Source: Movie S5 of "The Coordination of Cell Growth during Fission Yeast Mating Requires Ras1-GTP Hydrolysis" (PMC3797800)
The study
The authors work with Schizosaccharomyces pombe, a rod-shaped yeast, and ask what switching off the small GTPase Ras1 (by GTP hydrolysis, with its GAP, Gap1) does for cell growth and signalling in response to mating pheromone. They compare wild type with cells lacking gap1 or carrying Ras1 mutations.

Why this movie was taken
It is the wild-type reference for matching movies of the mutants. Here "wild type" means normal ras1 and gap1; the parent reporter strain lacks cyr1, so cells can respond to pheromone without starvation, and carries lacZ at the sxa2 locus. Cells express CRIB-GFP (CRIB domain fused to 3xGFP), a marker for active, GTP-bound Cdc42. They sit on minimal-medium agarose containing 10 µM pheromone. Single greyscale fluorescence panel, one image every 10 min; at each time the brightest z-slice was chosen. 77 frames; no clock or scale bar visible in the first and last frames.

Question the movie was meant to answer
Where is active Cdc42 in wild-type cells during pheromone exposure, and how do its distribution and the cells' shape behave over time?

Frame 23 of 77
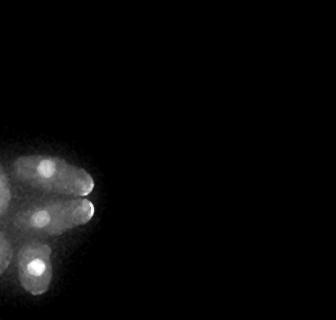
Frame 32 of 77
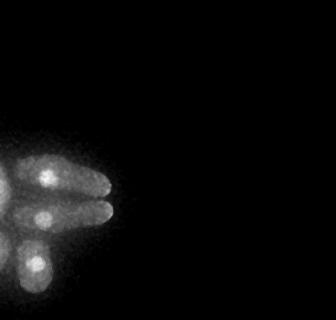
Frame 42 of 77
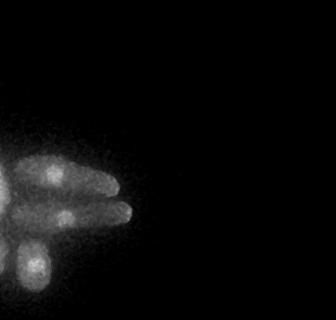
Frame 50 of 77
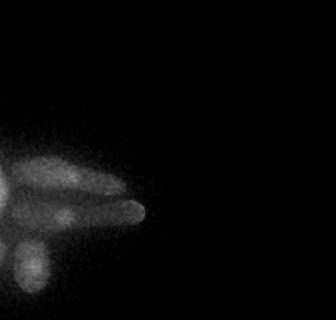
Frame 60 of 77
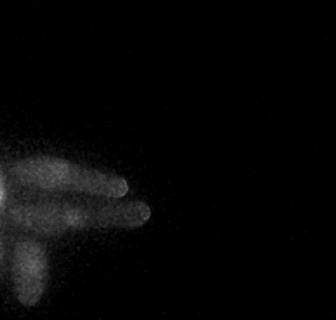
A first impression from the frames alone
Possible repeated upset in one cell: a mild episode before the dramatic contraction, both accompanied by loss of active Cdc42 at the tip. Seen: in frame 33 the uppermost cell has an unusually bright, compact, elongated nucleus, mottled cytoplasm and almost no tip cap, and its growth then slows. In frame 48 the same cell shows a much stronger version: bright patchy cytoplasm around dark round spaces, a bright irregular nucleus and slight shrinkage, followed by a smooth cell with no visible cap. The sister alongside changes little either time. Inference: one cell may have recurrent brief stress, water loss or wall failure and repair, each disturbing polarity. The cap was already weak in frame 32, so loss of polarity may precede the first episode. Local wall failure in a long, growing projection is a possible cause. A focus change or a different chosen z-slice could produce the mild episode.

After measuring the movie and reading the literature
Yeast cell collapses briefly, recovers, then stalls
One of three followed wild-type yeast cells exposed to mating pheromone suddenly shortened and turned patchy in a single image, then became smooth again and survived with a faint growth-site signal for about an hour; an earlier, milder pause in the same cell is not shown to be the same kind of event, and the cause is untested.

The tests that would settle this could not be run: no z-stacks, no volume or wall marker, no faster imaging, and only three events. The cause is therefore open.

What is seen is abrupt. In frame 48 one of three followed wild-type cells shortens by about 3%, its cytoplasm breaks into bright patches around dark round spaces, and its nucleus becomes small and bright. Texture doubles relative to all 23 preceding measured frames, and fluorescence relative to the sister rises from 1.04 to 1.21. The sister and lower cell look normal in the same image, so it is not field exposure, scaling or focus. By frame 50 the cell is smooth, with no excess loss of reporter. A brief loss of volume that concentrates the soluble reporter is the simplest reading, but volume and turgor were not measured.

The cap is present in frame 48, weak in 49, absent from 50 to 56 and back by about 59-63; the cell stalls over frames 48-55. Against a purely private event, the sister's cap also weakens in 50-53 and both cells barely grow in 56-62. Both tips later jump together, so regrowth is less certain than survival.

The earlier episode is different. In frames 31-35 the cap fades gradually and growth pauses relative to the sister. Frame 33 shows no shortening, no abnormal texture and no unusual nuclear ratio, only a brightening of about 8-10% and an elongated nucleus. A field-wide brightness step at 32 and the choice of the brightest z image complicate it. Cap dips without any episode occur in both sisters. A repeated upset is possible but not shown.

By viewing, one of about eight cells in Movie S7 turns granular, recovers and builds a cap at the opposite end, and one of about seven in S8 dims, pulls apart inside its outline and refills over about an hour. None of about nine cells did so in the frames viewed of S6. Mutant labels of S7 and S8 conflict with Figure 9. The cap is disturbed in all three events, but the order differs.

The paper reports lysis and enlarged vacuoles in mutants; in the passages read it reports no reversible collapse, and its 8 h wild-type panel resembles frames just before the event. Stress-induced disturbance of Cdc42 is known from abstracts; the nearest papers opened, the source and PMC13108886, do not describe recovery in the passages read.

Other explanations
1. Focus or z-slice choice. Frame 48: about 0.05; against, neighbours stay normal, the tip retracts, texture rises about twofold. Frame 33: about 0.5 for the brightness and mottling; for, the highest-intensity slice is chosen and texture and length are ordinary; it does not explain the growth pause.
2. Recurrent stress in one vulnerable cell (first reader). About 0.2; for, same cell, pause with brightening then collapse; against, the first has no shrinkage or texture change, its cap falls before rather than after, and the 42-43 dip has no episode.
3. Phototoxicity or decline as a contributing trigger. About 0.3; for, field-wide dimming, B's cap falls in 50-53 and both cells slow in 56-62; against, only A collapses.
4. Local wall or membrane failure, then repair, as trigger. About 0.35; for, the S8 cell dims, shows a gap behind the tip and refills; against, no leak is seen in A and there is no wall marker.
5. Death or lysis. Below 0.03 for A; smooth cytoplasm and a cap return.
Rivals 2-4 concern the cause and can overlap; none was tested.

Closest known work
Nearest opened: PMC3797800 (source, passages): same movies; lysis and enlarged vacuoles in mutants. Left as new: a collapse that a wild-type cell survives, plus recovery in 1 cell each of S7 and S8.
PMC13108886 (opened, passages): CRIB-GFP in ras1.G17V mating cells and vacuoles at conjugation tubes of fusion-defective pairs; no reversible collapse in those passages.
Abstract only, not opened: PMC5106388 (stress kinase Sty1 regulates location of the Cdc42 polarity module; drug-induced). PMC3798271 (heat stress lowers Cdc42 activity for a period and alters growth). PMC10274794 (turgor and isotonic point from volume and cytoplasmic fluorophore intensity). PMC12363806 (wall-integrity pathway in mating budding yeast). PMC3240611 (growth zones rebuilt after wall removal).
Five searches, titles and abstracts only, returned no paper evidently describing spontaneous reversible collapse in pheromone-treated fission yeast; a full-text mention could be missed.

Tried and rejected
Checks had wrong regions of interest; a check merged the cell with its neighbours, so S7 and S8 events rest on viewing, not measurement; the texture-spike detector failed its positive control (frame 48). None is used. Shaft-width estimates in a check jump between frames and are not used. That both episodes are the same kind of event: tested by length, texture and nucleus/cytoplasm ratio, not supported. That cap loss precedes collapse: rejected for frame 48 (cap 1.47, 1.45, 1.91, 1.33, 1.01 in frames 46-50), while in the S7 cell the cap went first. That cap dips mark episodes: not supported (A at 42-43 and B at 51-53 dip without one). The lysis-continuum idea was dropped as untested. One S7 cell (upper right) stays granular over frames 57-70 and was not counted because it is not a brief event.

